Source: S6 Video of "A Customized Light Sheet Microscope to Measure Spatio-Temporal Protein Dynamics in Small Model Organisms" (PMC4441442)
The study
The authors build a light sheet microscope and use it to image fluorescently tagged proteins in 3D in whole, live adult C. elegans, including photobleaching (FRAP) experiments.

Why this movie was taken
It is a FRAP test in one transgenic animal carrying IFE-2::GFP (green), a tagged translation initiation factor (an eIF4E isoform) driven by its own promoter; the strain also carries DCAP-1::dsRED, not shown here. Worms were immobilised with nanoparticles on agarose pads without anaesthetic. A focused 488 nm laser bleached the anterior part to about 10-20% of its initial signal. Light sheet stacks (typically 80-120 planes, 7 µm steps) were then typically taken every 30 min for 3 h. Each stack is shown as a 3D rendering turning through 360°; after each full turn the next time point is shown, so turning is a change of viewpoint, not worm movement. Single panel; no clock, scale bar or labels in the frames seen. The exact time points, and whether a pre-bleach one is included, are unsure.

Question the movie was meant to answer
How does IFE-2::GFP signal in the bleached anterior part and elsewhere compare between time points after bleaching?

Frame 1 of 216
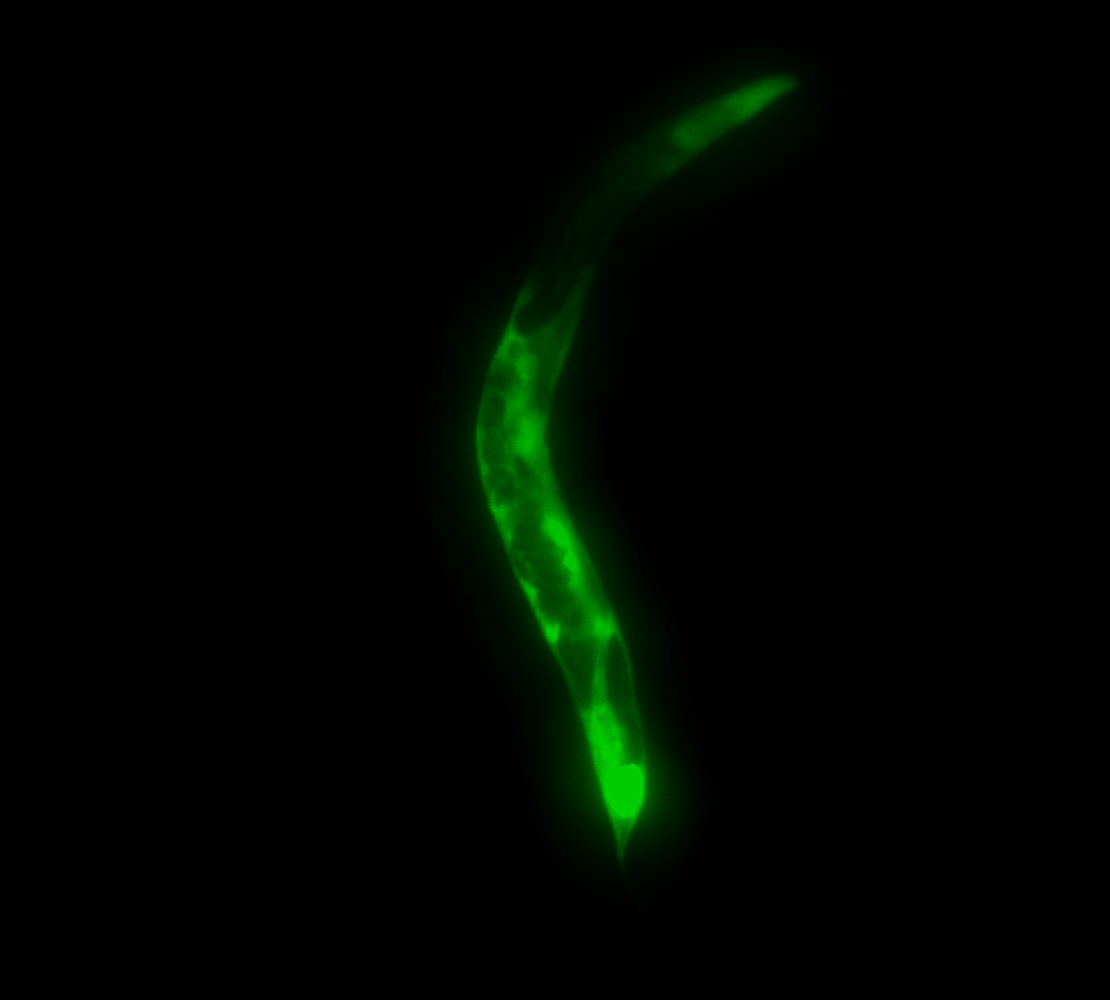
This adult *C. elegans* carries IFE-2::GFP, so its signal reports where the tagged protein is abundant. IFE-2 is an eIF4E isoform: it binds the 5′ cap of mRNAs and helps recruit ribosomes, and in other work it acts mainly in the soma, where its loss lowers protein synthesis and extends lifespan. Bleaching destroys the fluorophore, not the protein, so any anterior recovery must come from newly made, matured IFE-2::GFP or from unbleached copies moving in. Membranes should confine most exchange to single cells, although the syncytial hypodermis could carry protein further.

Now the animal has a steep IFE-2::GFP gradient along its body. The trunk and the region before the whip-like tail are bright, while the stretch behind the head is almost dark and the head, probably mostly pharynx, keeps a moderate signal. This fits an already bleached anterior, but without a confirmed pre-bleach stack, low expression there cannot be excluded. The bright, irregular trunk tissue is probably intestine and other soma; the smooth dim ovals are probably gonad or embryos, where transgenes are often silenced. A rounded mass near the tail, of uncertain identity, appears saturated, so changes in its protein level could go unseen.

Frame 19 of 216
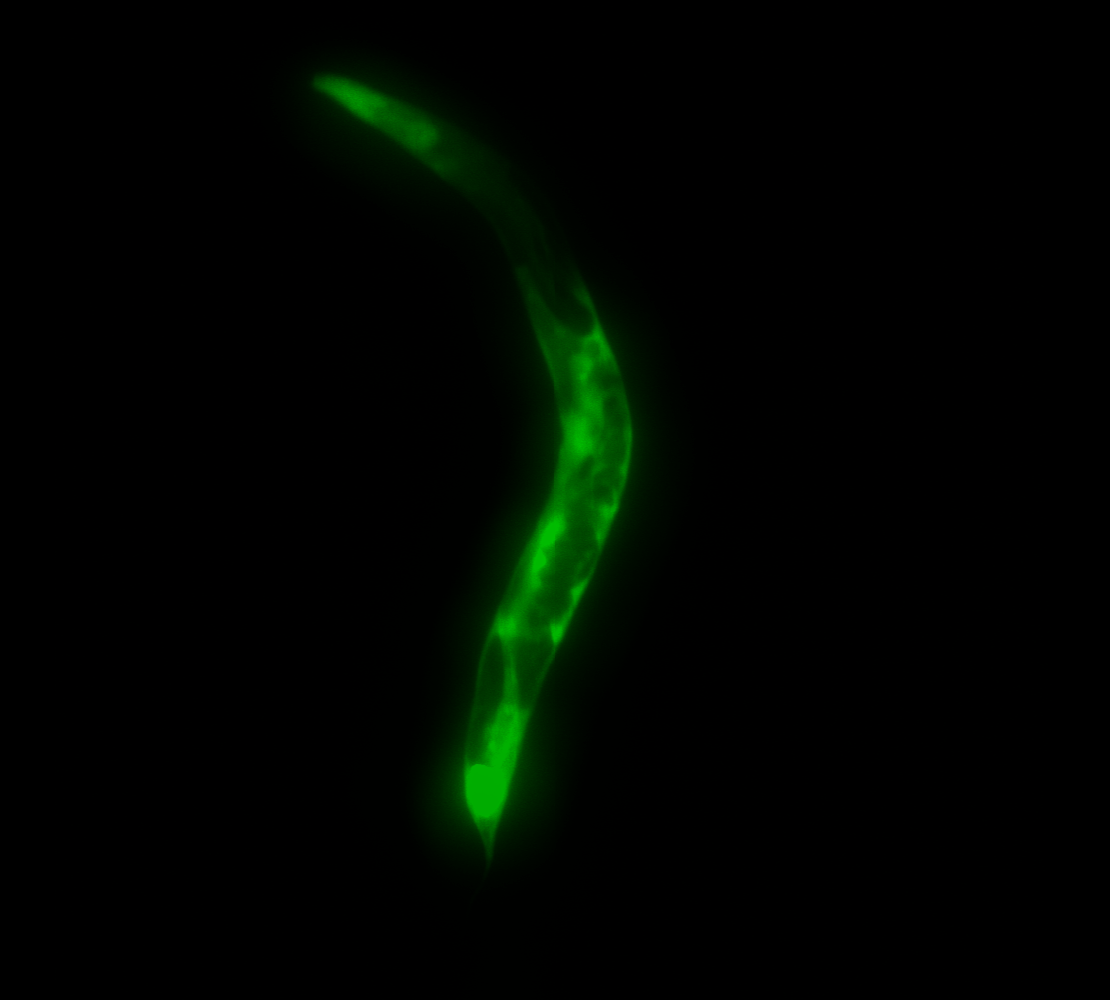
The animal's IFE-2::GFP distribution did not visibly change. This half-turn shows one time point from its other side, so it says nothing yet about recovery. It does show that the deficit behind the head runs through the body's depth: that stretch stays faint from the side and from the opposite face, while the trunk stays bright, so shading by overlying tissue on one side is unlikely. Bleaching across the whole body width would do this, though low native expression still could too.

The trunk's IFE-2::GFP-rich tissue keeps its sharp front edge. Behind the mid-trunk, a narrow bright strand, probably intestine, passes between dim, smooth compartments, probably gonad, and joins the bright tissue before the tail. The rounded mass there looks slightly duller, as does the trunk, more likely a rendering effect than protein loss.

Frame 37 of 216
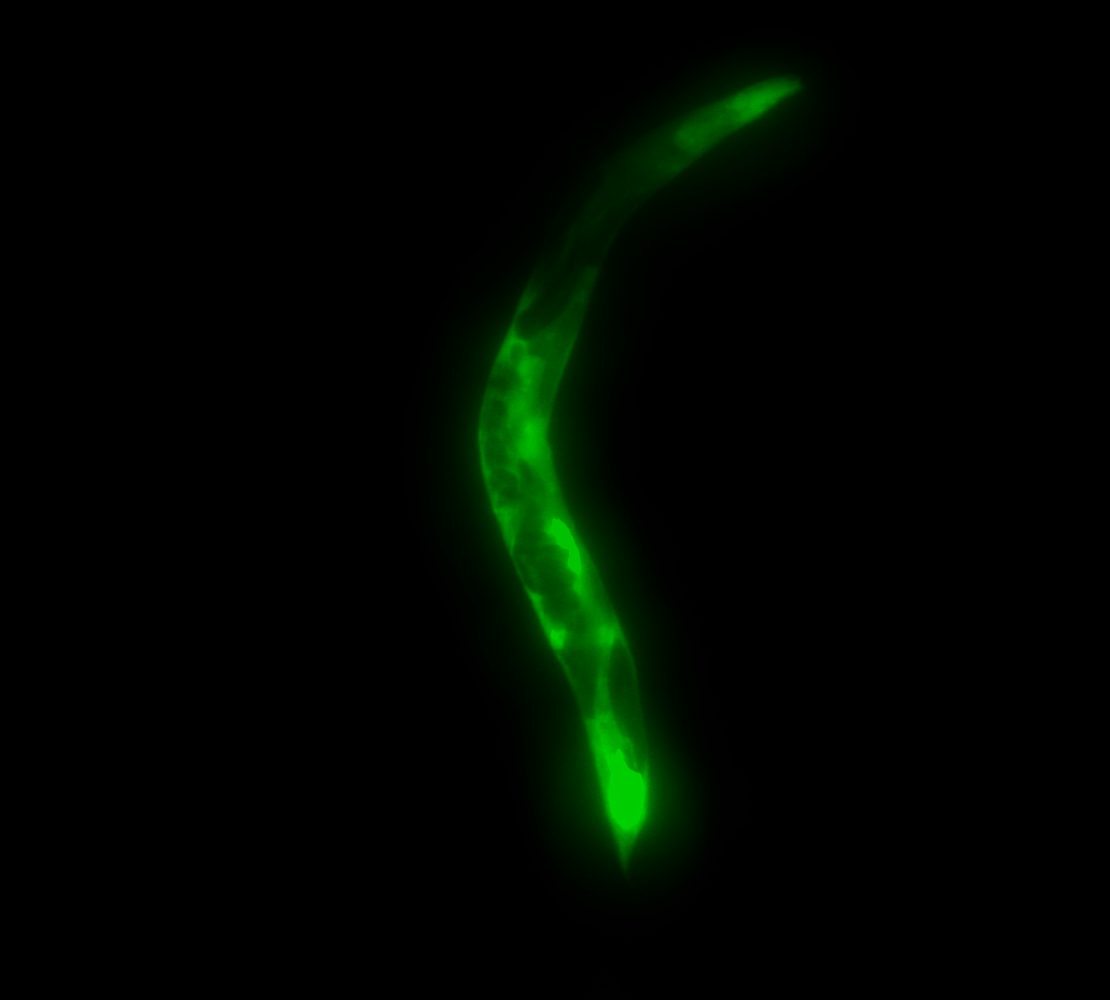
The animal has begun to regain IFE-2::GFP in its anterior. The turn is complete and this is probably the first view of the second stack, about 30 min later if the usual interval was used. As the stack changes, the stretch behind the head brightens about 1.4-fold and the head about 1.2-fold, against about 1.1-fold for the front of the trunk. A general brightening should lift all three alike, and the dark pocket at the trunk's front does not brighten, so added haze is unlikely too. Partial recovery after bleaching fits best, by new IFE-2::GFP maturing or unbleached copies spreading within cells. The first stack was therefore probably taken after the bleach. The stretch is still far dimmer than the trunk, which keeps its front edge, as membranes between cells would allow.

The trunk's two IFE-2::GFP-rich strands, which flank the dim compartments, overlapped edge-on and separated again, so both tissues lie side by side in the body. This fits intestine displaced by gonad or embryo-filled uterus, though the strands need not both be intestine. The saturated parts of the tail-end mass and mid-trunk patch also enlarge abruptly with the new stack; slight tissue shifts, more protein or a brighter display could each do this.

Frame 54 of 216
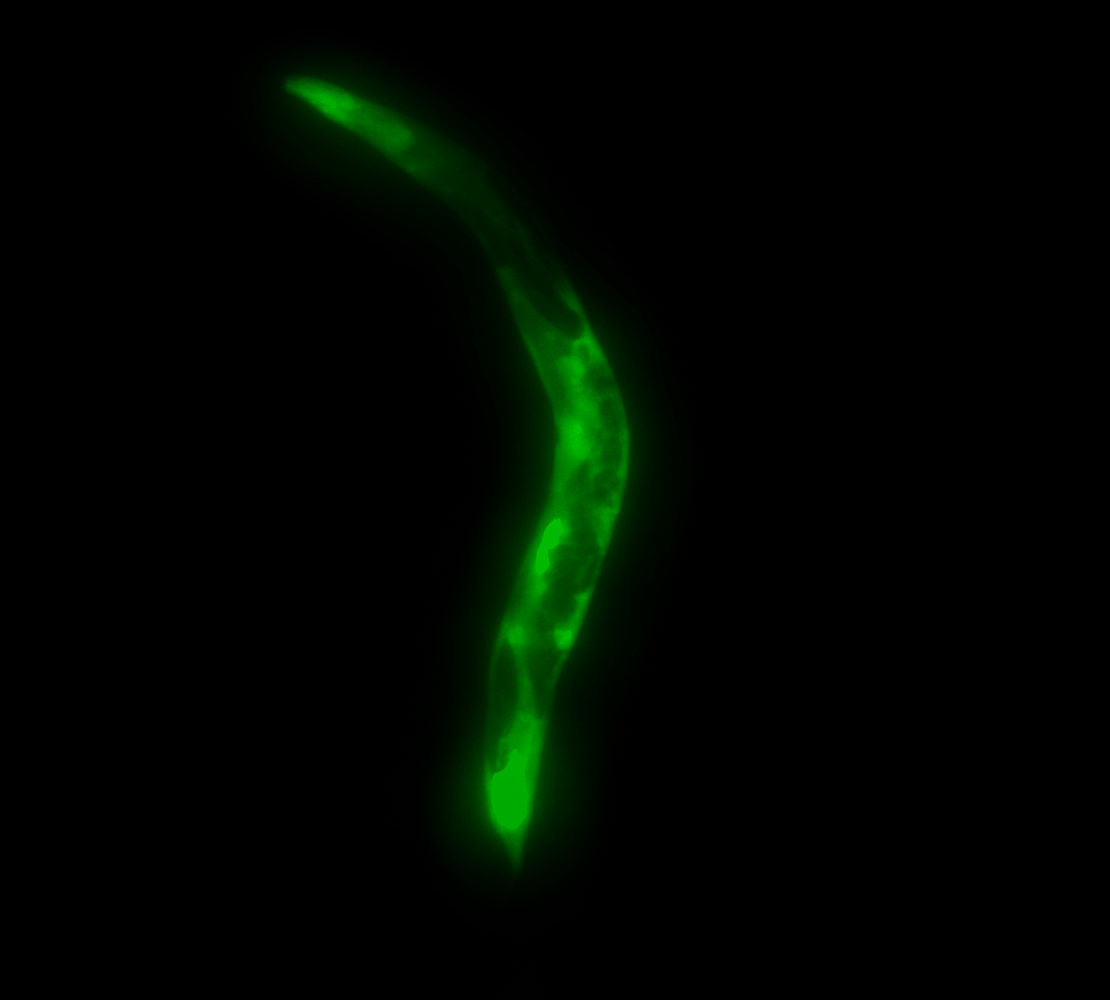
The animal's IFE-2::GFP pattern did not visibly change during this half-turn, which probably shows the second stack from its opposite face and so adds a viewpoint rather than elapsed time. The stretch behind the head stays much dimmer than the trunk from every side, yet it is about 1.4 times as bright as in the matching view of the first stack. The partial anterior recovery is therefore present from both faces, not a trick of one viewing angle, and no bright front of tissue or protein advances from the trunk into the stretch.

The head keeps its moderate signal in two successive patches along its axis, which fits pharyngeal muscle bulbs, though other head cells may contribute.

The tail-end mass and mid-trunk patch dim again in this view, as expected from depth shading, yet both keep flat, hard-edged areas. The flat areas are probably saturation in the stack itself, so IFE-2::GFP changes there cannot be judged.

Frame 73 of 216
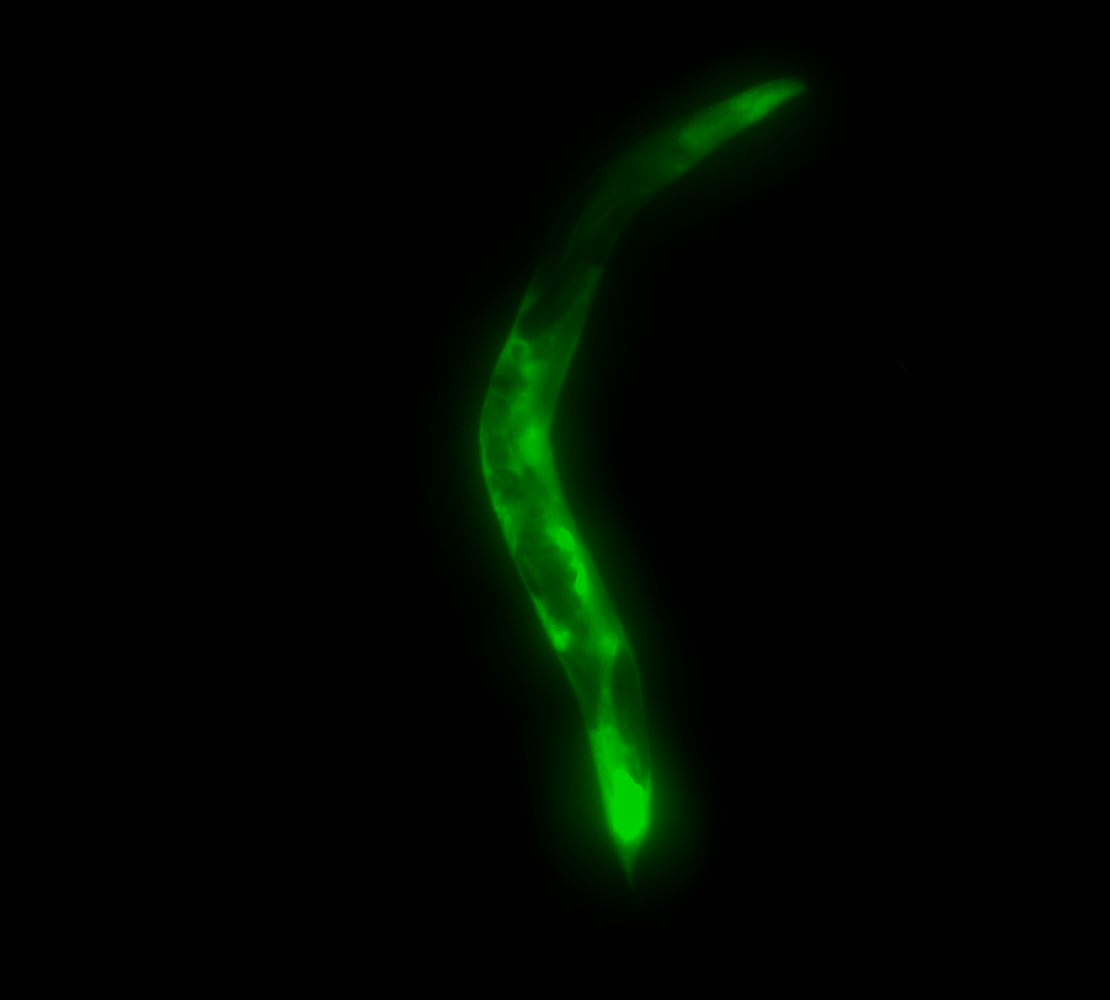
The anterior gains IFE-2::GFP again at what is probably the first view of the third stack, up to about 1 h after the first. The 36-frame turn fits six stacks. As the stack changes, the stretch behind the head brightens by about 16%, while the front of the trunk dims by about 10% and the head hardly changes. Opposite changes in neighbouring regions cannot come from display scaling alone, so the stretch, now about 1.65 times its first level, is probably recovering. It is still much dimmer than the trunk. Slow synthesis, GFP maturation over tens of minutes and restricted exchange between cells would all make such a return partial and gradual.

The posterior tissue also changes with the new stack: the saturated mid-trunk patch splits in two, the tail-end mass loses its forward extension, and the saturated area there shrinks by about a fifth. The tail-end tissue also sits further back by nearly 2% of body length while the head stays put, so the immobilised worm has stretched slightly. Tissue shift probably explains part of the posterior change; a modest IFE-2::GFP loss or bleaching by repeated imaging could add to it, so I would not call it protein turnover.

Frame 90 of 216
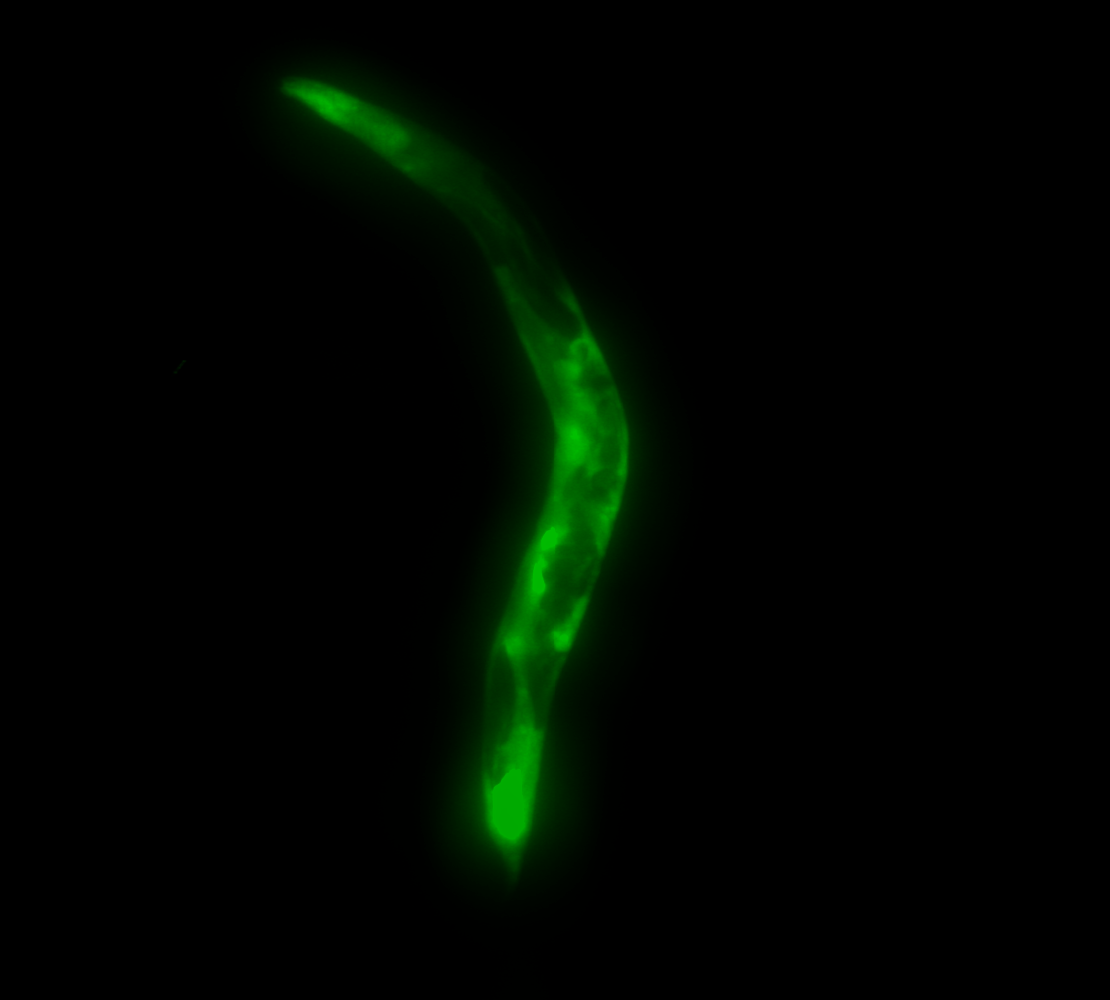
The animal shows no visible IFE-2::GFP redistribution here; this half-turn probably shows the third stack from its opposite face, so little or no experimental time has passed. The stretch behind the head keeps its partly recovered, still low signal from every side, and the head keeps its moderate signal.

The trunk's front border is stepped: signal reaches further forward along one side of the body than the other, around a dark pocket, and this arrangement simply mirrors as the view turns. Free protein would mix within a cell but stop at its membrane, so such an edge probably follows cell borders. That would fit bleached and unbleached cells lying side by side, but so would cells with different native expression. The step has kept its place since the first stack while the stretch ahead of it brightened, so protein is probably not spilling across it from the trunk.

The two-part mid-trunk patch and the shortened tail-end mass persist through this turn, as a real difference between stacks should, though modest protein loss, imaging bleaching and slight tissue movement remain indistinguishable.

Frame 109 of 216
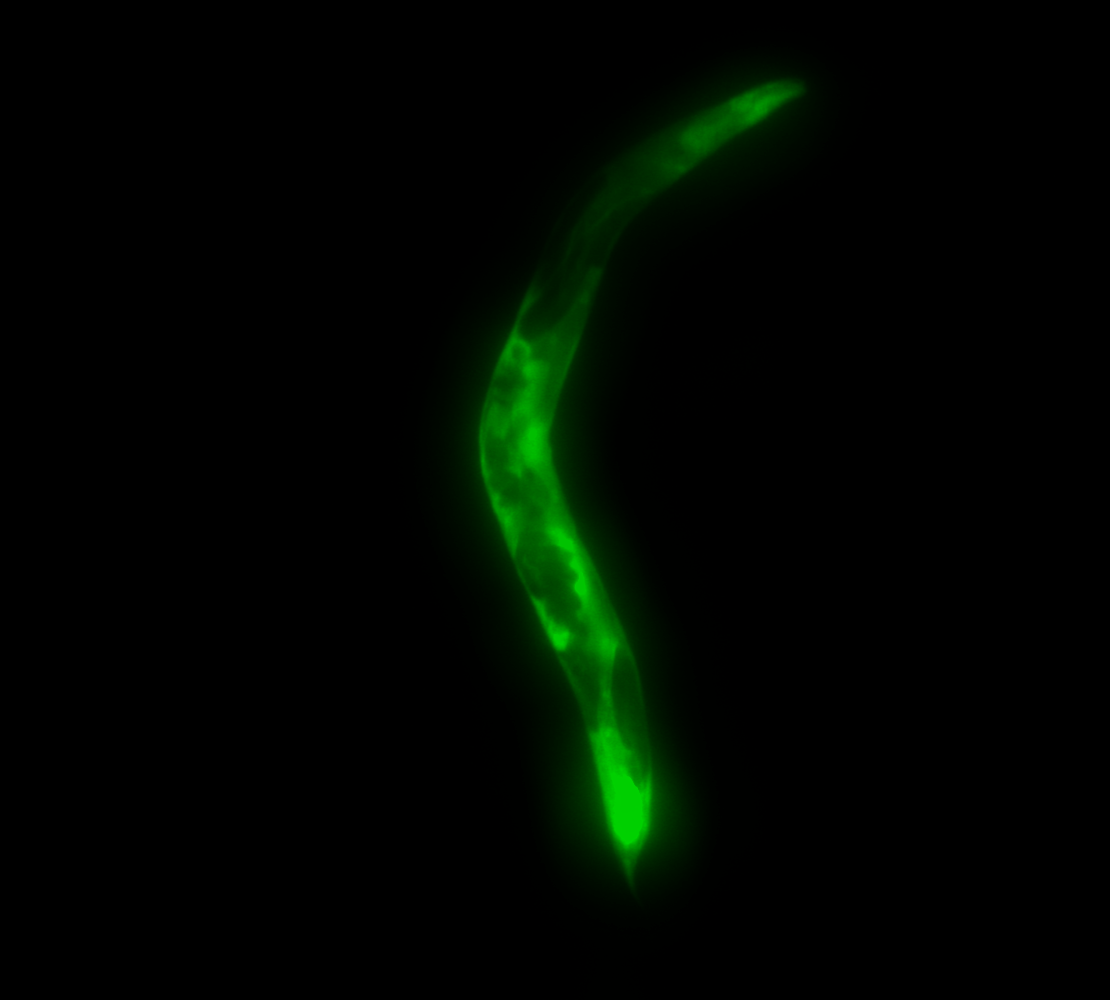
The anterior gains a little more IFE-2::GFP at what is probably the first view of the fourth stack, up to about 1.5 h after the first. The stretch behind the head brightens by about 13% as the stack changes and is now nearly 1.9 times its first level, but the front of the trunk brightens by about 9% too, so the relative gain is small. The rise since the first stack is larger toward the head than beside the trunk, and the stepped front border has not moved. That pattern argues against inflow from the trunk and fits new synthesis in the anterior cells, or spread within cells from the head side.

A rounded body also emerges in the front half of the trunk, beside the bright gut-like tissue: it brightens by about a third with the new stack, while the dark compartment behind it does not. It could be an embryo or another cell gaining IFE-2::GFP, or tissue moving into place.

The mid-trunk patch thins to a scalloped strip without flat area, and the saturated tail-end area narrows by about a tenth. The trunk overall does not dim, so bleaching of the whole body by imaging is not evident here.

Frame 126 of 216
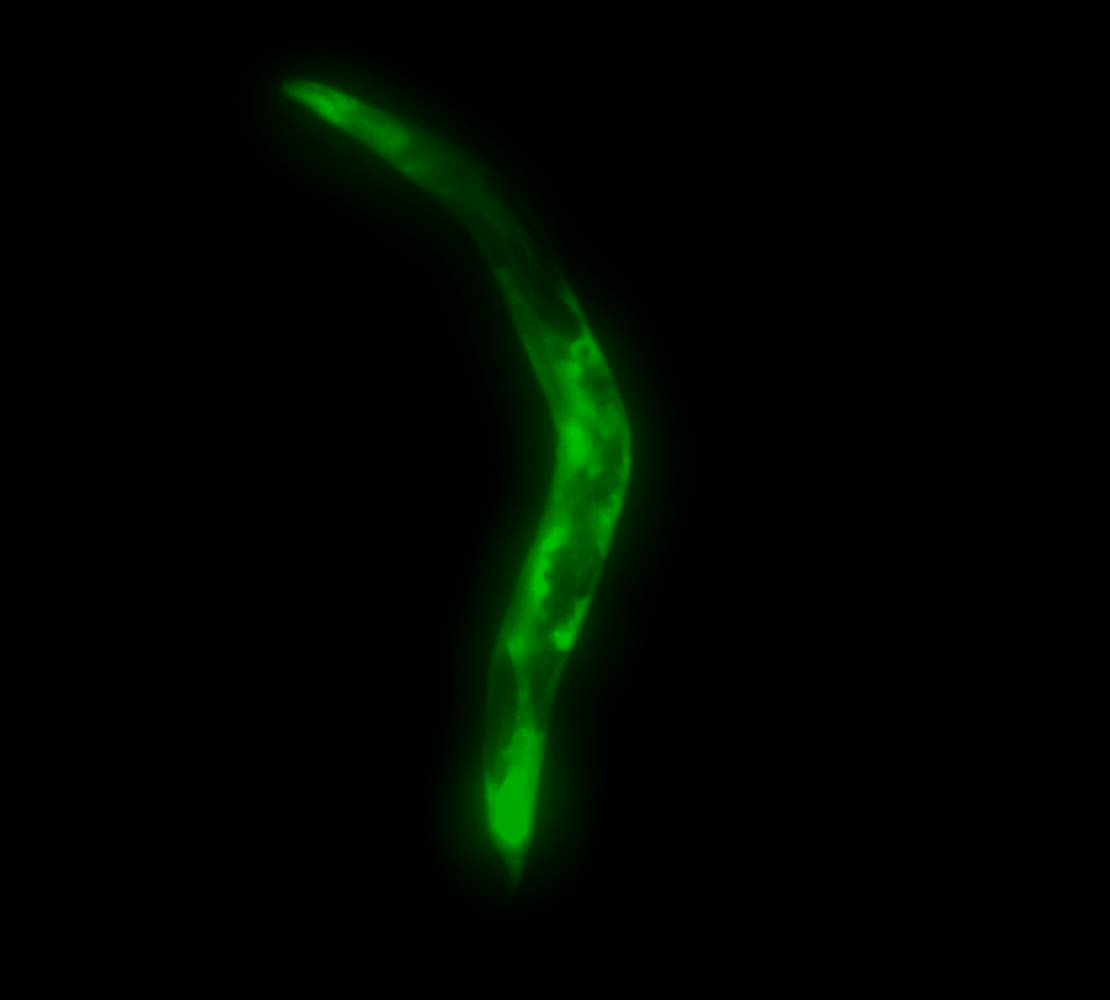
The animal's IFE-2::GFP distribution did not visibly change. This half-turn probably shows the fourth stack from its opposite face, so the partly recovered stretch behind the head is seen again rather than later. The rounded body in the front trunk is visible from this face too, so it is a real structure in this stack. The reduced flat area of the tail-end mass and the scalloped mid-trunk strip hold through the turn, which fits a lasting difference between stacks.

The paired dark compartments suggest another reading of the front border. The dark pocket there lies about as far ahead of mid-body as the smooth oval lies behind it, as expected for the two gonad arms of a hermaphrodite. My frame 90 note gave too much weight to bleached or low-expressing cells; the pocket may simply be gonad, with the step partly its outline.

Beside the posterior oval, a signal-rich strand continues toward the tail, whereas the tissue ahead of the anterior pocket fades. If both are intestine, which runs from pharynx to rectum, this asymmetry favours bleaching, as does the rise ahead of the pocket since the first stack, though native regional expression may add to it.

